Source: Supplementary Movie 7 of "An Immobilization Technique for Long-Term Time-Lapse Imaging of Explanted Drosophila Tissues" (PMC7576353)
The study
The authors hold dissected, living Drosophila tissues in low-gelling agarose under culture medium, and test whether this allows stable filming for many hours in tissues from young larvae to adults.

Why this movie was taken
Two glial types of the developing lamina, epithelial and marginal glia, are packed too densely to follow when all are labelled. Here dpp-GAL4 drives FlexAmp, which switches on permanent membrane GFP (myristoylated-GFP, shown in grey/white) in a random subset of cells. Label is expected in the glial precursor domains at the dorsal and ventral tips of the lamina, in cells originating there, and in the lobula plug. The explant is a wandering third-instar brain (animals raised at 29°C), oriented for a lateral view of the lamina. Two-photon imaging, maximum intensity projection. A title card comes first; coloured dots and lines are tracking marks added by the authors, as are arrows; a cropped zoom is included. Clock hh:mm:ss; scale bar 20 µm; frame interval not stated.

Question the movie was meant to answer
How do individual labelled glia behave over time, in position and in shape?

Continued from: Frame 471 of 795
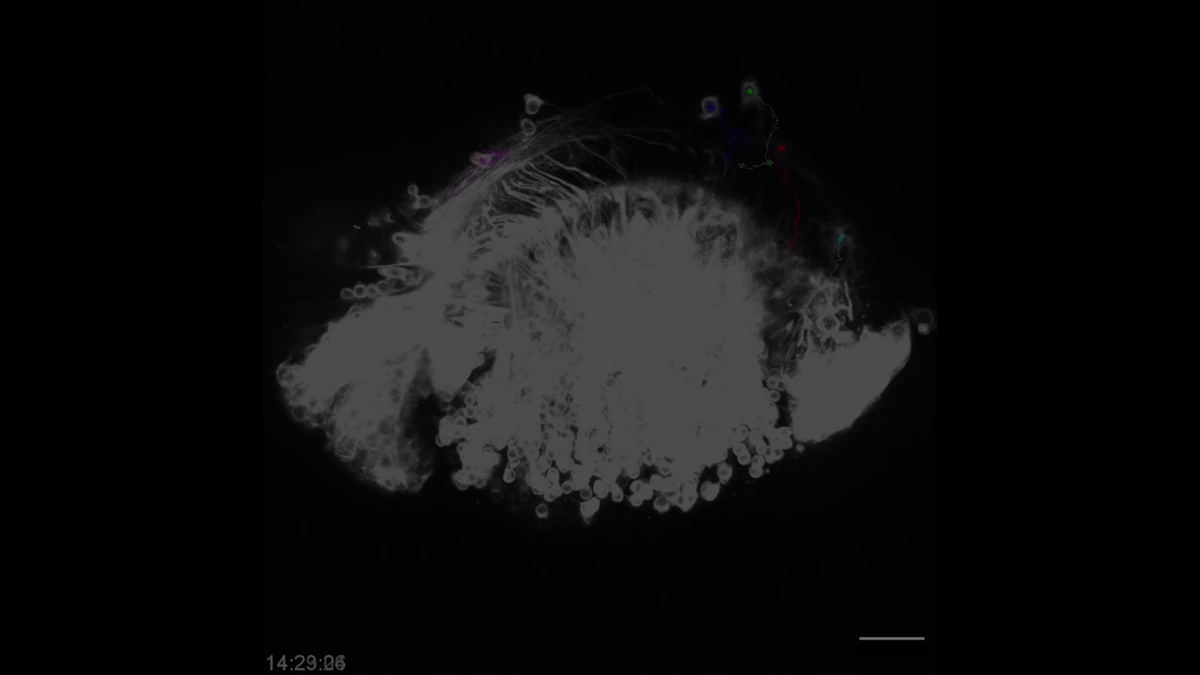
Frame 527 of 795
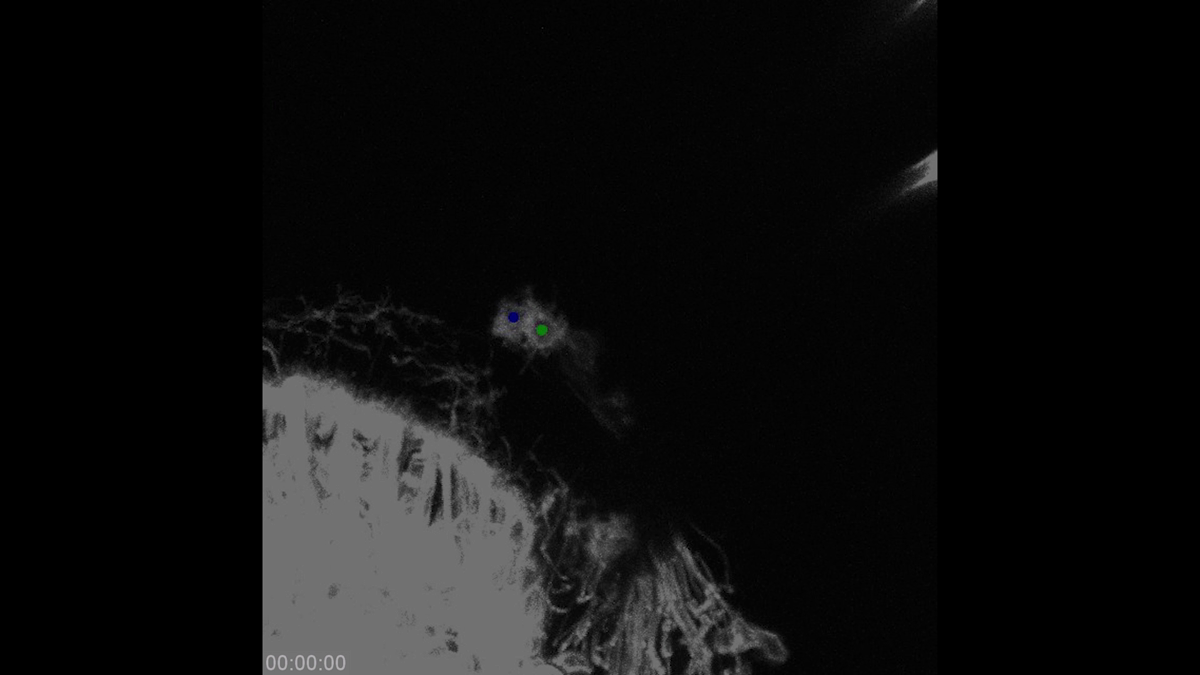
The glia have not restarted their journey: this is the same explant replayed from 00:00:00 at twofold magnification, so the pair's return to contact is an edit, not backward migration.

The closer view refines the starting state. The two cells' centres lie only about 5 µm apart within a shared ragged patch, and short protrusions project from its edge, as expected of cells probing their surroundings before moving. The membrane behind them is not one smooth tail: a faint patch abuts the pair, and a thin strand leads to a second patch, reaching about 18 µm in all. It may be a trailing process with swellings or parts of one or more dimmer cells, so a single rear process is now less secure.

Nearer the progenitor domain, a diffuse patch lies within about 10 µm of where the third cell's track later begins and could be that cell. Beside it, elongated, parallel labelled profiles point outward; whether they are glial or neuronal remains unclear.

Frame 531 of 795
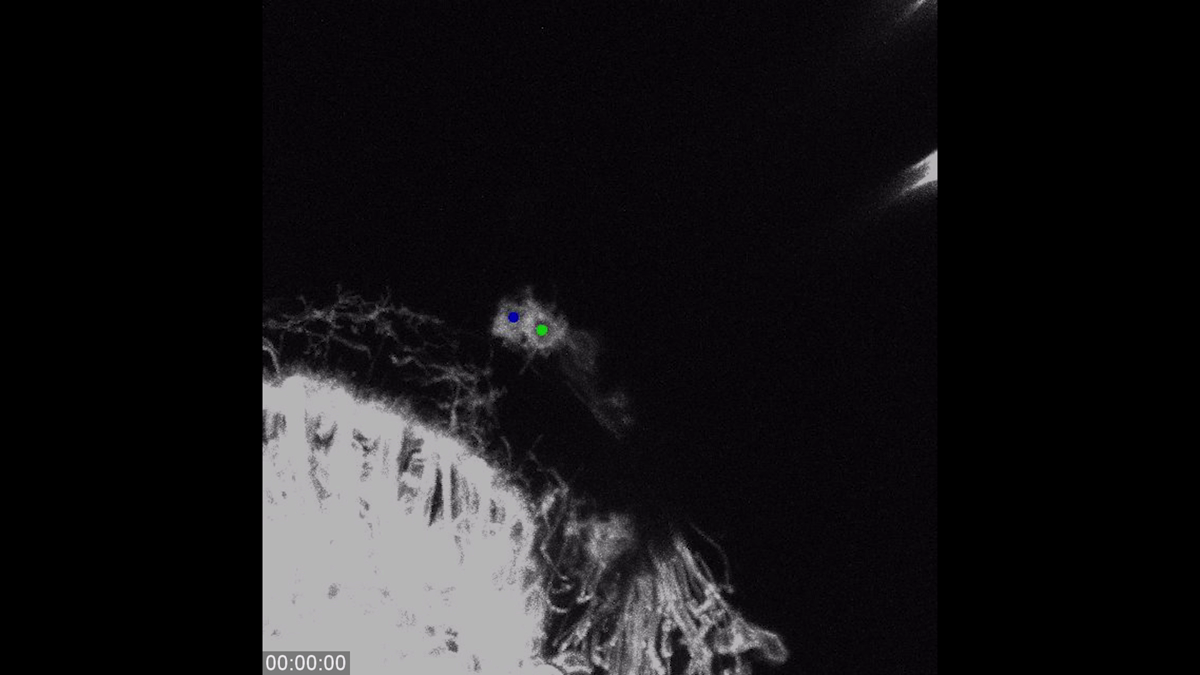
The glia do nothing new here: the tissue clock still reads 00:00:00 and every outline holds its place, so the brightening is the replay fading in, not GFP accumulating.

At this brightness, the original pair shows no single dominant leading process. Short protrusions of a few micrometres rise from its outer edge, and a thin one of about 4 µm points inward toward the plug, while the dimmer membrane trails toward the nearer flank. Protrusions on several sides would suit cells that are sampling their surroundings without a settled direction, and the pair did pause and wander before advancing. That link is a guess, since a still cannot show whether any process is extending or retracting. The small dark gaps within the patch probably mark cell interiors, because the GFP is anchored to membrane.

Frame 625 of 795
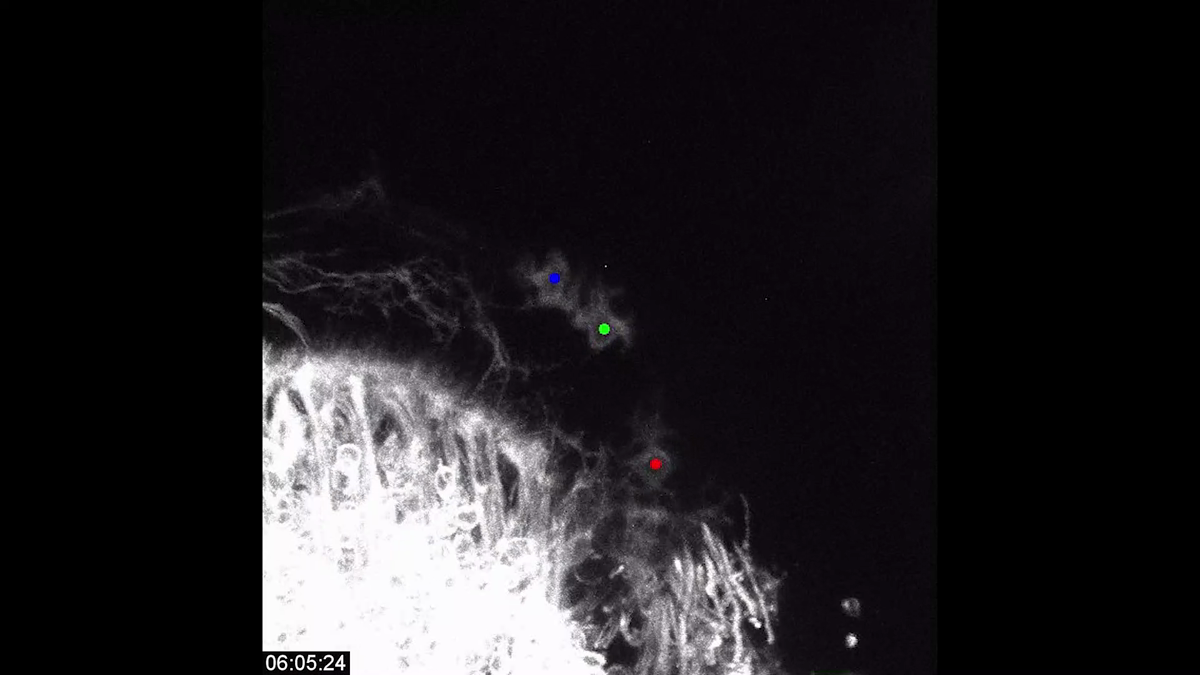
The paired glia pull apart by remodelling their processes, and each takes its own direction. The cell farther from the flank starts an outward process by 01:28 and extends it to roughly 8–10 µm by 02:37–03:47. Its body shifts the same way until about 04:37, as expected if the process gains traction. The process then shortens into broad lobes and the body falls back about 3 µm by 06:05, so this first advance is partly abandoned; the process probably lost its grip. Its partner moves sideways toward the flank, and most of the separation, from about 5 to 12 µm, occurs before 03:47. Membrane still bridges them afterwards, perhaps as adhesion or overlapping processes.

The dim membrane behind the pair forms a rounded outline at 01:28 and is gone by 02:37, favouring a separate faint cell, perhaps leaving the imaged depth. The third glial cell becomes distinct at the outer edge of the diffuse patch and creeps about 6 µm outward, with branched processes ahead of it.

The plug's arch and neighbouring neurites also shift outward by about 3–6 µm, so a good part of these outward movements is probably tissue displacement. The tissue does not follow the fall-back, which is therefore the cell's own.

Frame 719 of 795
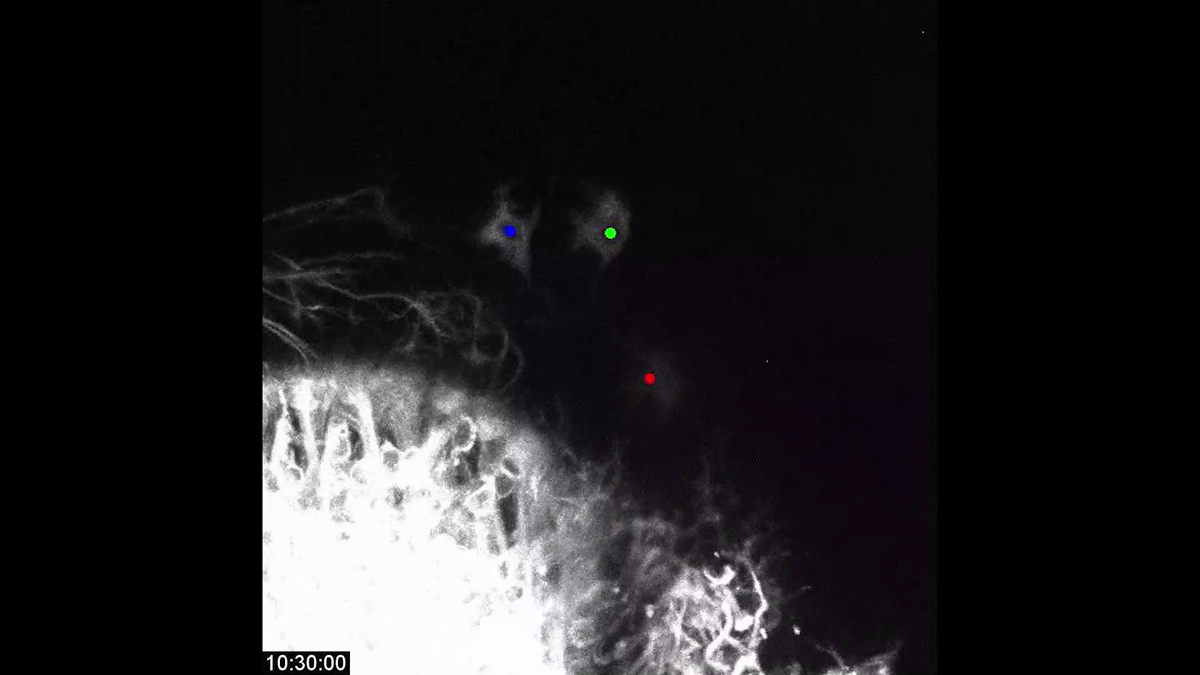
The glia resume migrating by a sequence the replay now resolves: a fine outward process thickens, then the body moves along its line. The nearer-flank member of the pair extends a broad process by 07:21 while its body lags, then advances roughly 11 µm between 07:27 and 09:20 and becomes compact. Its membrane bridge to its partner is drawn out into a thin thread as the body leaves. The thread is still present at 09:20 and fades only by about 09:55, so the cell moved before contact was lost; it is probably a stretched tether or trailing process rather than a restraint whose release started the move. The partner and the third cell move only about 2–3 µm during that advance, but after 09:20 gain about 5 and 6–7 µm by 10:30; the third had kept a thin process pointing ahead.

This staggered timing argues against a shared push. Because the plug's arch and nearby neurites sink inward by about 1–3 µm here, tissue displacement cannot explain the outward advances. The process probably anchors and contractility pulls the body after it, though neither is labelled.

In the flank cluster, straight parallel profiles become curled and disordered, from remodelling, changing depth or declining tissue health.

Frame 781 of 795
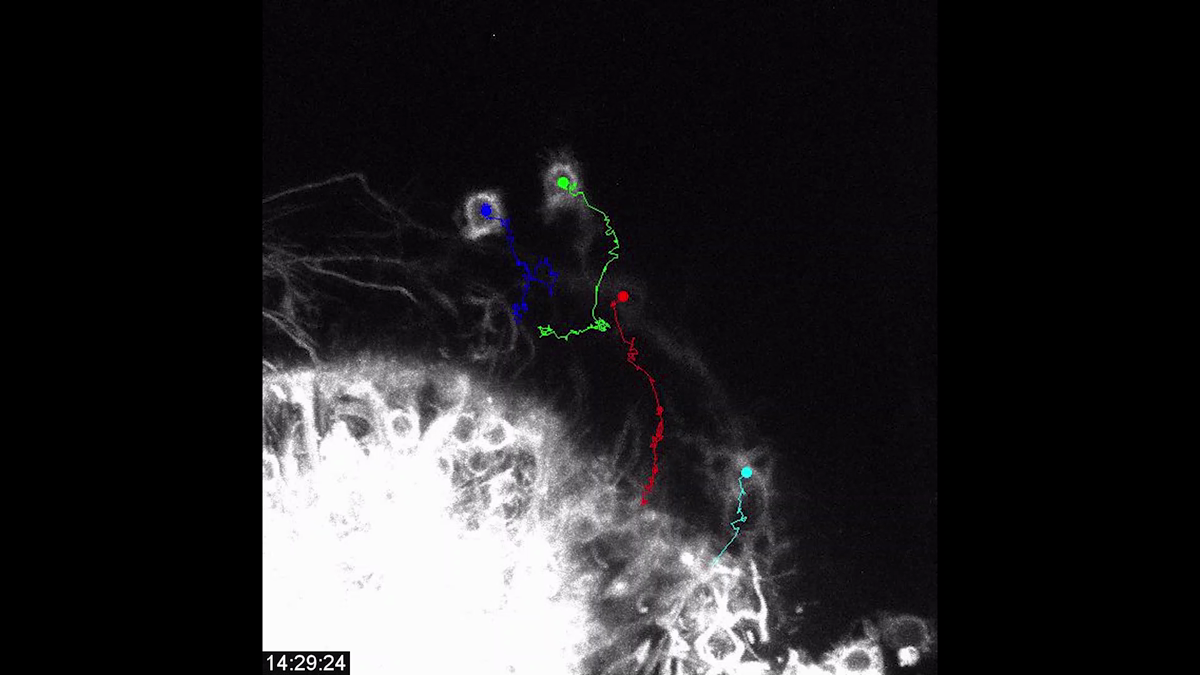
The nearer-flank glia advance as a staggered file, each moving in its own burst and then slowing. One of the pair pushes a broad lobe ahead by 11:14, and its body moves about 7 µm into that space by 12:10, the same process-then-body sequence as before. It then nearly stops, leaving a thin rear process toward the third cell. Its partner gains only about 4–5 µm, briefly trails a thin rear process of its own at about 12:10–13:00, and changes from spiky to rounded, perhaps settling or only resting. The third cell's largest step, about 6 µm, comes later, between 12:42 and 13:39, while the rearmost advances at 4–5 µm per hour.

A faint arched membrane strand, discernible from about 12:17 and clear by 12:42, links these last two cells over roughly 25–30 µm. It could be a trailing process, a leading process or both, and probably marks a common route.

Rounded cells become clear at the plug's margin and in the flank cluster, through rearrangement or a depth change. Their crisp outlines weaken my suggestion of declining tissue health.

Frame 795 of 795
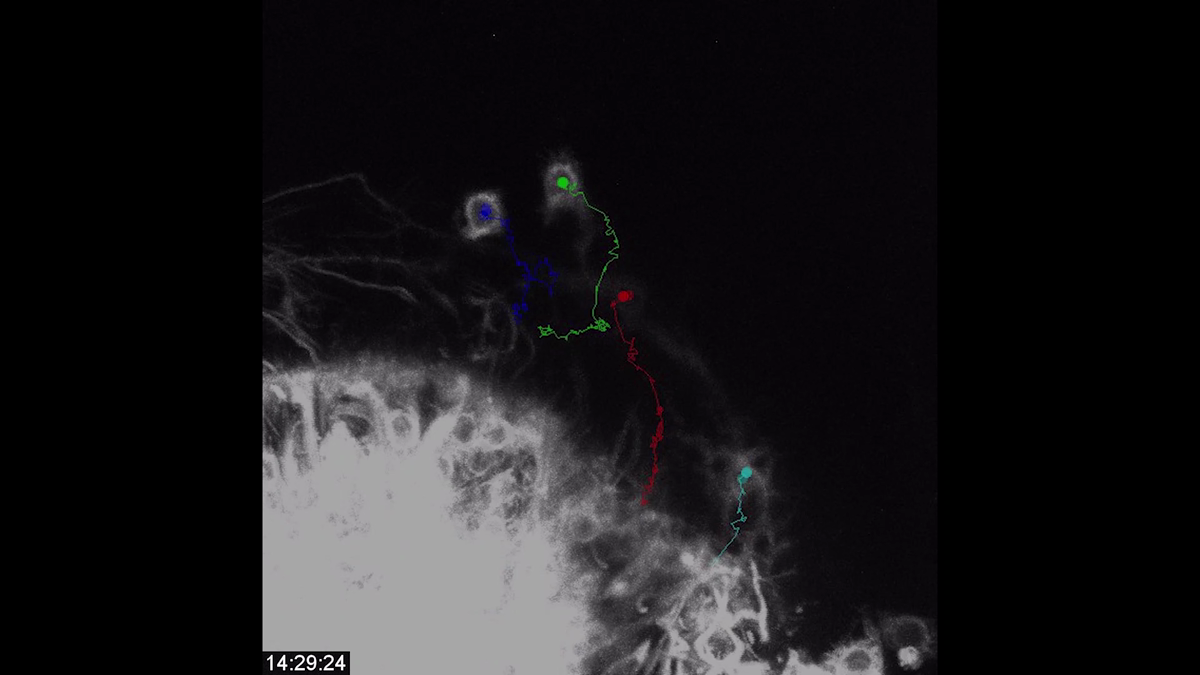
The glia do nothing new here: the tissue clock stays at 14:29:24 while the replay is held and fades out, so the loss of brightness is an edit, not a fall in membrane GFP.

The final still shows the nearer-flank cells in different states. The original pair's member nearer the flank keeps a fringe of fine protrusions on its outer side and faint membrane behind, so it probably remains able to move. Its partner, farther along toward the middle of the lamina, is a rounder ring of membrane with few processes, and the third cell is only a haze at the end of its track, perhaps because it lies deeper. Filming ends before any cell has been shown to settle.

Overall, the movie supports individually timed, intermittent migration with repeated reshaping. Without layer markers or labelled axons, it cannot say which cells become epithelial or marginal glia, or what guides them.

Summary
Epithelial and marginal glia arise in dpp-expressing domains at the lamina's tips and are known to migrate into the layers where photoreceptor axons stop. FlexAmp membrane GFP records dpp-GAL4 history, making a few of these cells visible beside the saturated lobula plug. At 00:00 two presumed glia lay about 5 µm apart in a ragged patch. By 03:47 they had separated to about 12 µm, one sending out a process of 8–10 µm; that process then shortened and its body fell back about 3 µm by 06:05. The other advanced about 11 µm between 07:27 and 09:20; its partner and a third cell surged afterwards. A far-flank cell, marked at 03:21, covered about 25 µm in 70 minutes and later stalled. A fourth near-flank cell was marked from about 11:58. By 14:29 net travel ranged from about 15 to 33 µm. The processes probably anchor and pull the bodies, but no adhesion or motor protein was labelled.

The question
The movie answers this partly. Individual labelled cells move intermittently, each on its own schedule, with pauses, detours, a retreat and surges; tracks at frame 441 show the differing paths. In the zoom (frames 531–795), cells extend processes, shift their bodies along them and become compact. Frame 795 leaves one of the pair rounded and the other fringed with protrusions. Neighbouring tissue shifted 3–6 µm outward in the first six hours, inflating early movements, but moved 1–3 µm inward during the later advances, which are therefore the cells' own. The far-flank burst is less secure: a labelled fragment moved along the same curve at the same time. Five tracked cells in one explant are too few to generalise. The movie does not separate epithelial from marginal glia, show that any cell settled, or identify the guidance.

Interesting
The membrane bridge between the pair is stretched to a thread as one cell advances, and fades only by about 09:55, after the advance (07:27–09:20). Contact loss therefore follows movement and is more likely its result than its trigger. Confidence is moderate for the order, low for the nature of the thread. Label the two cells differently, image adhesion proteins, and cut the bridge by laser to see whether the move comes earlier.

A faint arched strand of about 25–30 µm links the third and fourth cells from about 12:17. Followers may use a leader's process or a shared axon track. Confidence is low, since projection can fake contact. Use multicolour labelling with marked axons, then ablate the leader.

Long fibres fan beyond the plug's arch toward the far flank at 14:23 but were sparse at 00:00 (frames 137, 441); signal there roughly triples, against about 1.4-fold in the partly saturated far domain. Plug neurons may be extending neurites while the glia migrate; dpp-positive inner proliferation centre domains are known to make T4/T5 neurons (PMC5997761). Confidence is moderate for neuronal identity and lower for growth, because depth shift or brighter GFP could reveal existing fibres. Film a T4/T5 marker in three dimensions.

